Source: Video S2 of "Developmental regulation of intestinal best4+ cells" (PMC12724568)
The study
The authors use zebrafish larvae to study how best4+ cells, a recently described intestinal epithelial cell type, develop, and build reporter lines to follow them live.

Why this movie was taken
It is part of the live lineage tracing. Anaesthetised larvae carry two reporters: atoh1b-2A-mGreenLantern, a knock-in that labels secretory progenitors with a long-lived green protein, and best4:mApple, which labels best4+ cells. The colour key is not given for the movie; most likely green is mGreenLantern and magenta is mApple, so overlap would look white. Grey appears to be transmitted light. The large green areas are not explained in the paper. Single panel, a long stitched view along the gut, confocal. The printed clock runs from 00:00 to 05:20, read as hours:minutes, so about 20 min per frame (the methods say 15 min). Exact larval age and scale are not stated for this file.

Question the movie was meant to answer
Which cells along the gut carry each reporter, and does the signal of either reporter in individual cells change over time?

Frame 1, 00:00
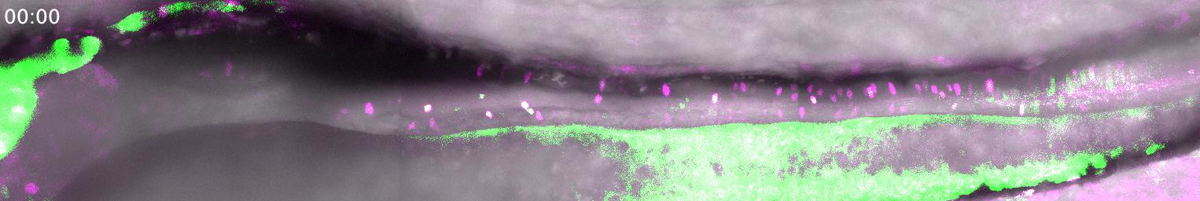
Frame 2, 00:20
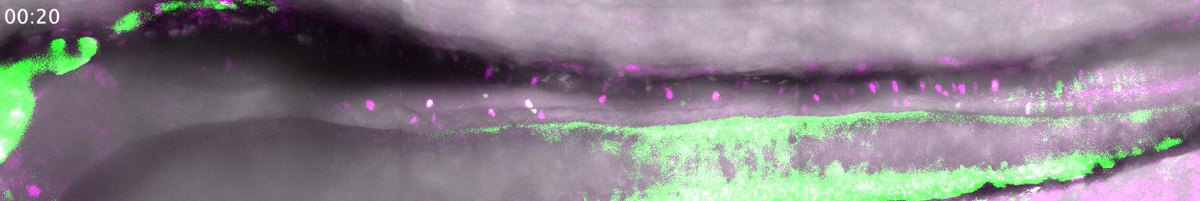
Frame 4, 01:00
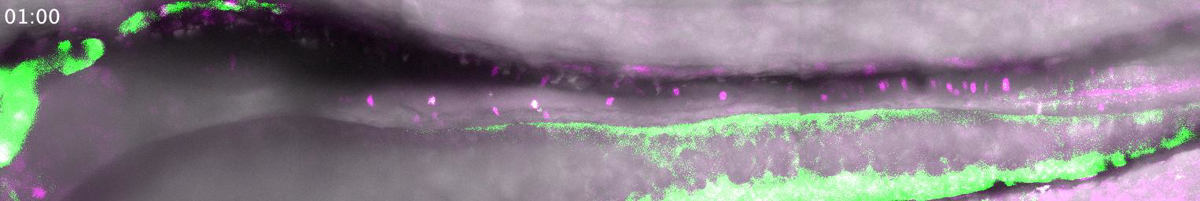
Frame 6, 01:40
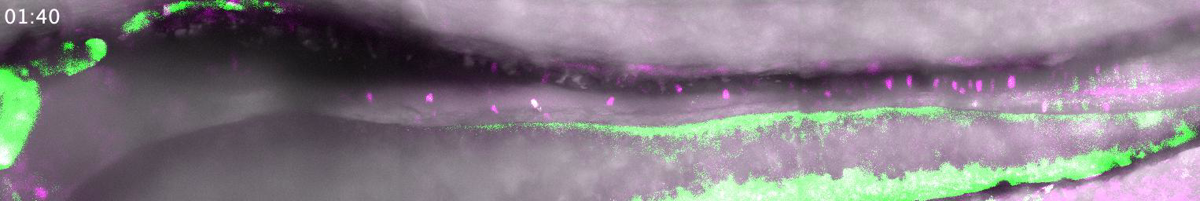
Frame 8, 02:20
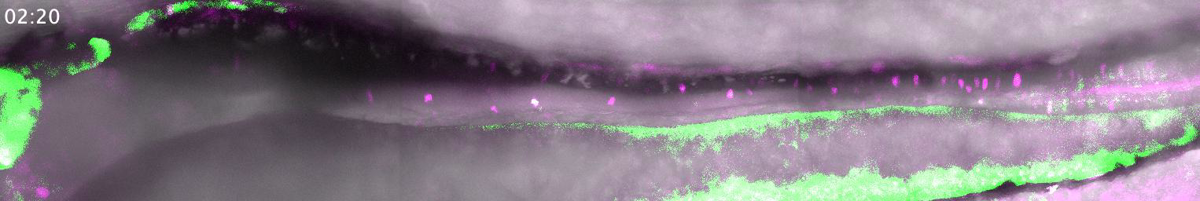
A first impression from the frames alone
One cell appears to pass from the atoh1b reporter to the best4 reporter within about five hours. Seen: the cell starts with mGreenLantern-channel signal and barely any mApple, shows both at 03:40, and has mainly mApple by 05:00 and 05:20, while a bright best4+ neighbour stays roughly steady. Established: mGreenLantern is long-lived, so it can outlast atoh1b expression, and best4+ cells have been proposed to arise in the secretory branch. Inference: bleaching can lower mGreenLantern but cannot raise mApple. Depth alone does not explain why mApple was weak when mGreenLantern was strongest. The main weakness is identity, because the cell is near the detection limit from about 01:00 to 03:20 and another cell could have moved into its place.

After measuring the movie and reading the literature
One gut progenitor gains the best4+ cell marker
In one live zebrafish larva, one of four small green gut cells, marked as a secretory progenitor, gained the red marker of best4+ cells over about five hours, a conversion the authors already describe; much of its loss of green is probably bleaching or a focus shift.

The decisive test, the z-stack with separate channels, could not be run. Identity therefore rests on position, and at 00:40-01:00 the cell is no brighter than the brightest empty gut nearby, or nearly so.

Biology: it is debated whether best4+ intestinal cells come from the absorptive or the secretory branch. The movie pairs a long-lived atoh1b reporter (green) with a best4 reporter (magenta). The reader picked one mid-gut cell that seemed to pass from green to magenta.

The colour sequence is there. The cell starts green (dG 66, dR 29), is faint at frames 3-4, carries both signals at frames 12-15 and ends magenta (dR 55-59, dG 18-22). Its red is firmly above background only from 03:40 (z 8-16). Unanchored trackers agree in both directions in 17 of 17 frames. The published single-channel panel of the first time point shows no visible mApple at the cell, though the composite allows a weak signal (z 2.5). Of four clear green-dominant cells, one did this.

The main rival is a second cell from another depth. An mApple cell lies by chance within 2.5-4 px of a given carried-forward position in 0.5-2% of cases, or about 2-8% over four cells. But focus shifts are real here: one nearby best4+ cell falls from 88 to 7 and returns to 94. I put true onset in the same cell at about 70%.

The loss of green is weak evidence for differentiation. Most of it occurs within 40 minutes, when the right neighbour also falls from 68 to 18. Bleaching or defocus is the simpler cause, but this is inferred and the two cannot be separated. In the only other two-reporter movie, the one cell tracked kept its green while gaining mApple over 20-30 h.

The paper already reports all of this: mGL+ cells becoming mApple+ in all gut segments, mGL decay in double-positive cells with this movie cited, and mGL+ cells that never convert. Fig 3D shows onset in another cell, Fig 3E-F the decay; the present cell appears unmarked in Fig 3C. One review still calls the lineage unresolved but cites this study; another favours an absorptive origin. What is left is one more example, perhaps later (100-120 hpf) than the quoted 72-88 hpf, with conflicting age labels.

Verdict: the observation is real in the pixels; mApple onset is probable for one cell; the green decline is largely unspecific; the finding is the source paper's own.

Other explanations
1. Another best4+ cell at a different depth came into view at the spot; about 18%. For: one nearby best4+ cell vanished and returned, and the target is at background in frames 3-4. Against: coincidence 0.5-2% per cell, although this counts cells at one plane and does not model neighbours of a shared lineage; no jump in the track.

2. mApple already present but dim or out of focus at the start; about 10%. For: red in frame 1 is z 2.5, not zero, and posterior cells regain mApple late. Against: green was at its maximum when red was weakest; Fig 3C shows no visible mApple.

3. Noise, compression or colour bleed; about 2%. Against: late red z 8-16; the green partner cell did not turn red-dominant as its green faded.

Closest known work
Nearest: PMC12724568 (opened; the source). Same reporters, same conversion, stated and shown. Left as new: only that this unmarked cell is a further example, possibly at 100-120 hpf rather than 72-88 hpf.
PMC13469264 (opened by search terms; review): calls the lineage unresolved overall, and cites Sur et al. 2025 for zebrafish tracing to ATOH1+ secretory precursors and Burclaff et al. 2022 for a weak human trajectory link. No new live data in the passages read.
PMC11371329 (opened by search terms; review): favours an absorptive origin.
PMC13381698 (opened by search terms; RANK and BEST4 cells in zebrafish): no match for atoh1b or 'secretory progenitor'.
PMC6138952 (not opened; mouse Atoh1 lineage tracing).

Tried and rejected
Red-channel blob counts as a focus index and R-G blob lists took in transmitted-light texture or the yolk edge; totals not used. The automatic list of green-dominant spots was mostly halos, dark-edge artefacts and noise, so only four clear cells were kept. The null windows of a check contained real cells in frames 2-9; replaced by cell-free spots in a check. The coincidence result of a check was cut off in the output and repeated in a check. The first media-5 tracker read mApple too low at frames 61-64; the second gave about 20-30 early and up to 192 late, but its position still jumps, so only the trend is used. The green partner's track jumped to its white neighbour in frame 6.

